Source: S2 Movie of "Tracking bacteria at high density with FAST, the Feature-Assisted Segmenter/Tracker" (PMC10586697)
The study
The authors present software that segments and tracks bacteria in crowded conditions, and test it on simulated data and on several imaging datasets of bacteria.

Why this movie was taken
It is a case study of tracking motile cells at high density. Wild-type Pseudomonas aeruginosa (PAO1), which move by twitching with type IV pili, were grown for 16 h at room temperature as an interstitial colony between 0.8% LB agar and glass. The monolayer near the colony edge was filmed in phase contrast (63x oil objective) by camera streaming at about 127 frames per second on average, with slightly uneven intervals. The single panel shows the grey image with tracked cells filled by instantaneous speed: black is slow, light orange is fast (colour bar in µm/s). Only trajectories longer than 200 frames are coloured, so uncoloured grey cells are not necessarily still. Circles mark time points interpolated by the software when a cell was briefly mis-segmented. The clip has 230 frames covering about 1.81 s (clock in frame). Scale bar 5 µm.

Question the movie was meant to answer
How do individual cells move within a densely packed monolayer, and how does speed vary between cells and over time?

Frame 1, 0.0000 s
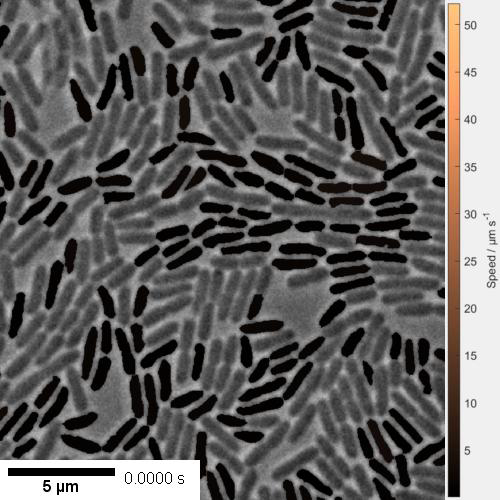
Pseudomonas aeruginosa cells form a one-cell-thick sheet between agar and glass, where they crawl by twitching. In other work, each rod extends type IV pili, mostly from its poles. PilB powers pilus assembly, the tip sticks to the surface or a neighbour, and PilT-driven retraction at about 0.5–1 µm/s drags the body forward, with one measured cell speed near 0.3 µm/s (PMC11125545). This helps the colony spread at its edge. Retraction pulls with tens of piconewtons or more, and when one pilus lets go while others are taut, the cell can snap to a new position far faster than any motor reels in. Filming at about 127 frames per second tests whether crowded cells glide smoothly or move in such jerks.

Phase contrast shows the cell bodies, not the pili. Most rods are 1.5–2 µm long and touch neighbours on several sides, so they align in rafts, with a lengthwise band crossing the middle. Differently oriented rafts meet around a few cell-free pockets. Some rods lie end to end, perhaps recently divided sisters.

Nearly all tracked cells are at the slow end of the scale. Even the highest readings, including some in the band, are only about 3 µm/s. Over roughly 8 ms that is about 0.02 µm, within outline error, so one frame cannot establish a real jump.

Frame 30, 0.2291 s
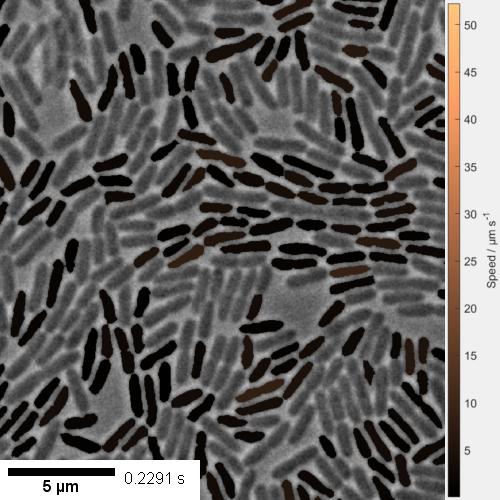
The crowded cells mostly hold their places. A rod sustaining 5 µm/s would travel over 1 µm in this interval, about half a body length, but none of the tracked cells shifts that far, and the median shift is only about 0.04 µm. Most of the higher readings pass from cell to cell and vanish while outlines barely move, so much of this flicker is probably outline jitter plus wobble against neighbours.

One cell does make a real jump. Just above the band, an upright rod reads about 14 µm/s near 0.02 s, and within roughly 16 ms its band-facing pole has swung 0.25 µm sideways. The rod then keeps its new angle, adding about 0.1 µm slowly. The swing outruns any reeling pilus, so a released pilus is the likely cause, though a neighbour's push is possible.

Slower pulling goes on as well. At the band's left-hand end, one rod creeps away from the band while those below creep toward it, each by 0.1–0.15 µm, and two rods inside the band creep about 0.15 µm toward its right-hand end. Averaging about 0.5 µm/s, this fits steady pilus retraction against crowding, with neighbours pulling independently.

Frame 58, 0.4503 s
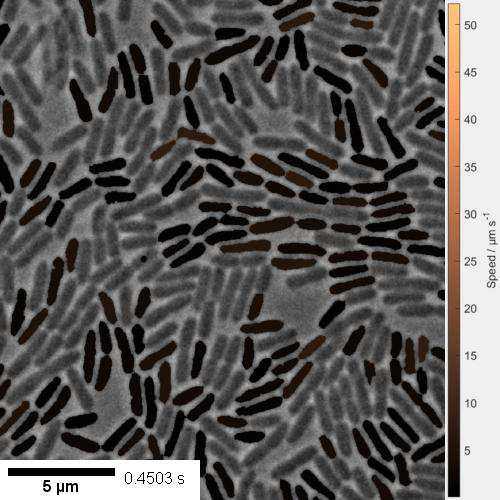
The monolayer stays jammed overall, but a few cells make small moves that outlast their speed flashes, the better evidence for real pulls or releases. At the band's upper margin, a long rod briefly reads about 17 µm/s near 0.30 s, then slows. It ends about 0.25 µm back along its axis. At the band's left-hand end, the rod that was creeping outward surges about 0.3 µm farther between 0.24 and 0.32 s, then slips back about half of that; its reading of about 10 µm/s near 0.41 s marks the backslip. Surge and recoil suggest opposing pili in a tug of war, or displaced neighbours pushing back. The two rods beside it shift outward by about 0.1 µm.

Beside the lower cell-free pocket, one rod swings toward upright, its pocket-facing pole moving about 0.3 µm. Just above, two side-by-side rods slip in opposite directions, so aligned cells do not move as one block. Along the pocket's lower margin, another rod slides 0.2 µm on its axis between about 0.29 and 0.36 s. Pilus retraction or sudden release could drive these shifts; pushing by neighbours remains possible.

Not every flash is motion: one upright rod reads fast only while its outline is malformed, so segmentation errors still inflate some speeds.

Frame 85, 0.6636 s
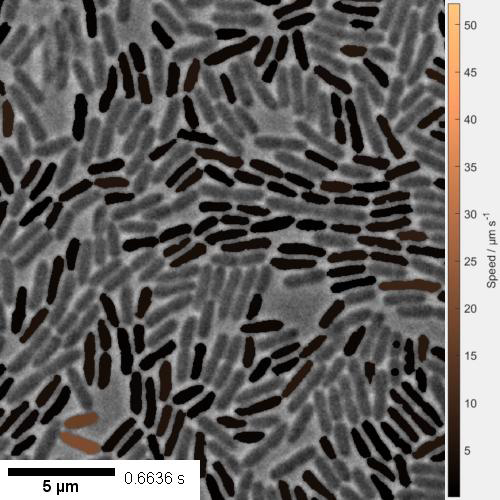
One cell breaks free in the largest snap so far, while the sheet around it stays jammed. Beside the upper-left cell-free pocket, a tilted rod holds its position until about 0.61 s. By 0.64 s its centre has moved about 0.65 µm and its leading pole about 1 µm, swinging it upright; it reads about 25 µm/s on the way, and then it stops. Its average of at least 20 µm/s far exceeds pilus retraction, so sudden release of a taut pilus is the likely cause. An untracked rod beyond its leading pole stays put until the snap and then ends farther away, perhaps shoved aside, although that rod could instead have pulled its neighbour.

At the band's upper margin, a rod reads about 30 µm/s near 0.52 s and ends about 0.4 µm along its axis, nearly all of it between 0.50 and 0.54 s, while its flanking neighbour finishes slightly the other way. Neighbours therefore constrain direction but allow sliding, and this step too is probably a release.

Two rods beside the lower pocket now read about 20 µm/s together, but neither is clearly displaced, so whether they have moved is unsettled.

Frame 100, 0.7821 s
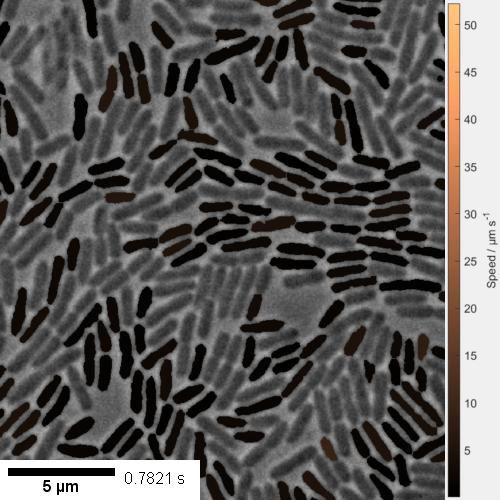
Two rods beside the lower pocket snap together, confirming that their joint fast reading at the last time point was real motion. Their pocket-facing poles stay nearly fixed while their far poles swing about 0.5 µm in the same rotational direction. The move is over by about 0.68 s, and both rods then hold their new angles with low speeds. Completed in roughly 16 ms, it is far too fast for pilus reeling. Probably a taut pilus let go, and contact or a shared attachment carried the partner along. A shove from an untracked neighbour could also do it.

A rod above the same pocket also jumps, then turns. Near 0.69 s it reads about 13 µm/s and slides about 0.25 µm lengthwise within some 24 ms, then tilts gradually to about 15° closer to upright by 0.76 s. The rod lying end-on ahead of it shifts about 0.2 µm the same way over the same moments, so contact probably passes the push from one cell to the next. The slide, near 10 µm/s, exceeds typical retraction, which again points to a release. Elsewhere the sheet stays jammed, with most flickers leaving no lasting displacement.

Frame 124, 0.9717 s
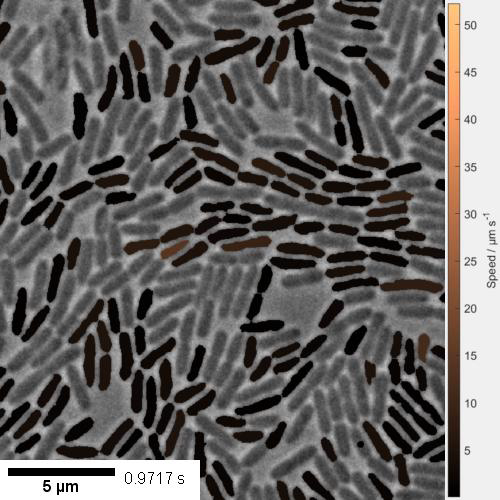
A rod at the band's lower-left margin snaps lengthwise, giving the highest speed reading so far. It rests until about 0.956 s, reads roughly 40 µm/s at 0.964 s, and by about 0.98 s lies 0.3 µm farther along its axis, with almost no rotation. That is too fast for reeling, so a pilus release is likely, with its aligned neighbours acting as rails; the rods on either side read faster for a moment but barely move. The rods that jumped before hold their new positions, so releases look local.

Slow slippage along the band is the other lasting change. Several rods in its upper rows end about 0.1–0.2 µm farther toward the right-hand end, while one just below, near that end, shifts about as far the other way. The same rods have been creeping in these directions from the start, some for about 0.4 µm in total, so a shear between rows is more than outline error. Averaging about 0.5–1 µm/s in this interval, it fits steady pilus retraction, with alignment guiding cells along their long axes; passive squeezing could do the same.

The rod newly coloured beside the central pocket was already there; only its tracking began.

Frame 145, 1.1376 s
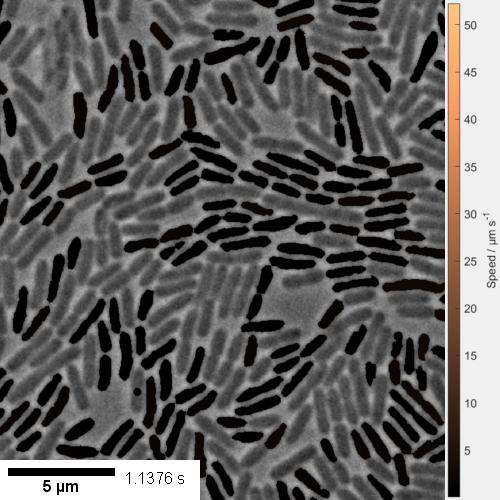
One rod steps backward against the band's slow shear. Along the band's upper margin, the same rod that slipped near 0.30 s backs up another 0.3 µm along its axis, while the rods flanking it shift by 0.1 µm or less. Nearly all of the move falls between 1.03 and 1.07 s, close to 10 µm/s, well above retraction, so a small pilus release or a sudden give by its neighbours is likelier than steady reeling. Repeated steps in one direction look like stick-slip: tension builds, then the cell slides. Just below, several rods creep another 0.05–0.1 µm toward the right-hand end, so opposite movements share one aligned band. Alignment probably provides the low-resistance tracks. In the upper-left raft, another rod tilts slightly, its upper pole shifting about 0.2 µm.

The end-to-end pair beside the central pocket reads about 10 µm/s near 1.11 s without shifting. Nearly all cells read slow together near 1.08 s and again now. Such dips recur every three to four frames while the field as a whole hardly shifts, so uneven frame timing explains them better than coordinated pausing.

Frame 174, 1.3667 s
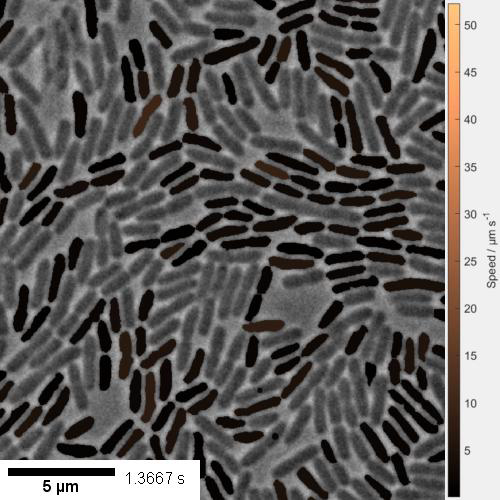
Two cells make short, lasting jumps while others creep between their neighbours. Beside the lower pocket, a long rod slides 0.3 µm along its axis toward the band between about 1.16 and 1.23 s, in a few quick steps, one reading about 13 µm/s. The rods flanking it stay put. At about 4 µm/s overall it outruns typical retraction, so a series of small releases is plausible, as is squeezing. In the upper-left raft, a newly tracked rod reads about 20 µm/s near 1.29 s and keeps an advance of about 0.2 µm along its axis, so this flash marks a real jump, probably a small pilus release.

At the band's left-hand end, two tracked rods lying end to end slide 0.1–0.15 µm outward along their shared line, mostly by about 1.27 s, and the rod flanking the inner one shifts about 0.1 µm with them. A pilus pulling the leader with its partner attached, the trailing rod pushing, or separate pulls could keep them together. At the band's upper margin, another rod slips 0.2 µm in the same general direction past an almost stationary partner. Averaging about 1 µm/s or less, these slower slips fit pilus retraction along aligned tracks, though passive squeezing remains possible.

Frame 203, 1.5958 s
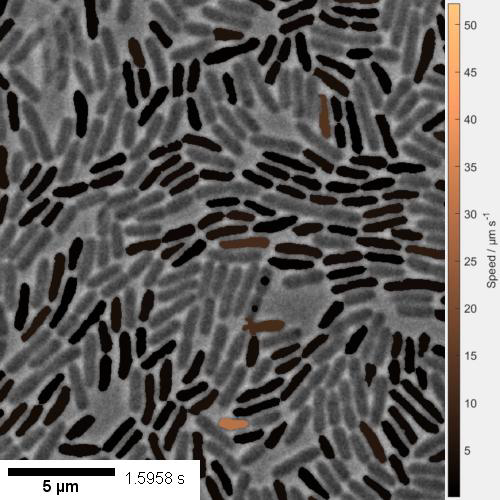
Two touching rods in the upper-left raft slide past each other in opposite directions, one creeping and one jumping. The tilted rod advances nearly 0.6 µm along its axis, mostly in small steps in the same direction, into the gap between two upright pairs. An upright rod on the gap's far side turns as its lower pole shifts about 0.2 µm away, suggesting that the arrival wedges it aside. The advance averages about 2.5 µm/s, above typical retraction of one pilus, so pulling combined with small releases or squeezing is plausible.

The long upright rod on the near side holds still until about 1.55 s, then reads about 30 µm/s near 1.56 s and stays about 0.2 µm farther back. That lasting jump probably reflects a small pilus release, perhaps triggered by its neighbour's movement. A rod far away, in the lower-right raft, also jumps about 0.15–0.2 µm at nearly the same moment, probably by coincidence.

Most other cells shift little, though the band's slow shear goes on, with many rods 0.1 µm farther right and its stepping upper-margin rod another 0.2 µm back. Beside the central pocket, a malformed outline explains one fast reading. A short rod below it reads about 30 µm/s only now, so its release is unproven.

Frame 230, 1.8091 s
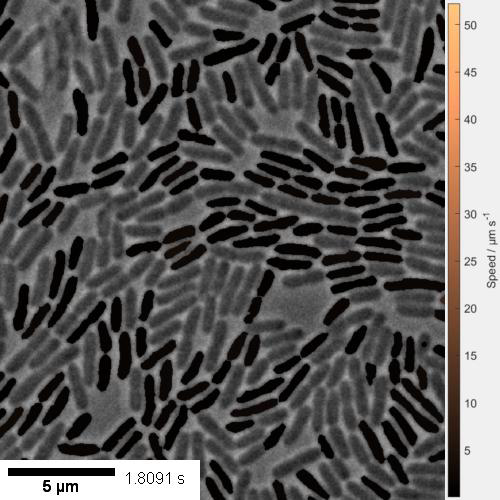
A rod at the band's lower margin, just above the central pocket, jumps and then creeps. Just after 1.60 s, with a reading of about 13 µm/s, it moves nearly 0.3 µm along its axis within about 30 ms. It then adds another 0.2 µm at about 1.3 µm/s, tilting slightly, while the rods flanking it shift by about 0.1 µm or less. A pilus release followed by retraction of those still attached fits well, though squeezing is possible.

Two other rods jump at almost the same time. The short rod that flashed near 1.60 s has turned about 16° and moved 0.4 µm by 1.61 s, and stays there, so its flash was real. Across the central pocket, another rod slides nearly 0.3 µm by 1.63 s. The three lie 5 µm or more apart, so a shared trigger is only a guess. At the left edge of the view, a partly visible rod swings between about 1.65 and 1.74 s, and the untracked rod beside it tilts with it, probably through contact. Above the band, a tilted rod slides about 0.35 µm in the last 40 ms.

The malformed cell beside the pocket never moved. Over 1.8 s, crowding holds the typical tracked cell to a net shift of about 0.2 µm, while several band rods creep 0.4–0.7 µm in opposite directions and one steps back about 1.1 µm.

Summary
*Pseudomonas aeruginosa* cells fill a monolayer in which each rod's movement is constrained by its neighbours. In other work, type IV pili extend, attach and retract at about 0.5–1 µm/s (PMC11125545), and releasing a highly tensed pilus is thought to fling the cell (PMC5385500); pili are invisible here, so the forces are inferred.

Most rods shift only about 0.04 µm in any 0.1–0.2 s. Brief jumps punctuate this throughout. An upright rod swings within about 16 ms near 0.02 s. Between 0.61 and 0.64 s, a rod beside the upper-left pocket jumps about 0.65 µm and swings upright. By about 0.68 s, two rods beside the lower pocket have swung together within roughly 16 ms. Near 0.97 s a rod at the band's lower-left margin snaps 0.3 µm lengthwise, and between 1.60 and 1.63 s three separated rods each jump 0.3–0.4 µm. These outpace retraction, so release is likely. Meanwhile the central band shears slowly: several rods creep 0.4–0.7 µm toward its right-hand end over the clip, a few creep the other way, and one at its upper margin backs up about 1.1 µm in repeated steps.

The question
Largely answered for this short clip. Within the packed monolayer, most cells barely move, band cells creep along their long axes at a few tenths of a micrometre per second, and some cells jump briefly and stop. Speed therefore differs strongly between adjacent cells and changes within tens of milliseconds. Comparing 0.4503 with 0.9717 s shows both pocket-side snaps, and comparing 0.0000 with 1.8091 s shows the band's opposed sliding.

Instantaneous speed is less certain than displacement. Readings below about 9 µm/s rarely left a lasting shift, and only about a fifth of those at 9–13 µm/s did, whereas most cells reading higher had really moved; a few malformed or flickering outlines are exceptions. Sheet-wide dips every three to four frames suggest uneven frame timing. Only long-tracked cells are coloured, and 1.8 s is too short to establish jump frequency or show that release causes them.

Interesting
1. Two touching rods snapped together near 0.67 s, and soon after a sliding rod moved in step with the one end-on ahead of it. One release may carry a partner through contact or shared attachment. The joint motion is clear, but the link is a guess. Fluorescently labelled pili, or wild-type cells mixed with *pilA* mutants, could show whether a pilus-less neighbour is dragged.

2. The two largest pole swings occurred beside cell-free pockets, while jumps inside rafts and the band were mostly 0.2–0.4 µm. Free space may let stored pilus tension become larger motion. With so few events, confidence is low. Longer recordings could compare jump rate and size with local free area, and *pilT* mutants, which cannot retract normally, should lose most jumps if pilus tension drives them.

3. Aligned rods slid lengthwise in opposite directions for the whole clip, some smoothly and one in steps. Alignment may form low-resistance tracks without imposing a shared direction. I am confident of the sliding, but not of its driver. Measuring displacement along and across cell axes against local alignment, in wild-type and *pilA* monolayers, would separate pulling from passive squeezing.

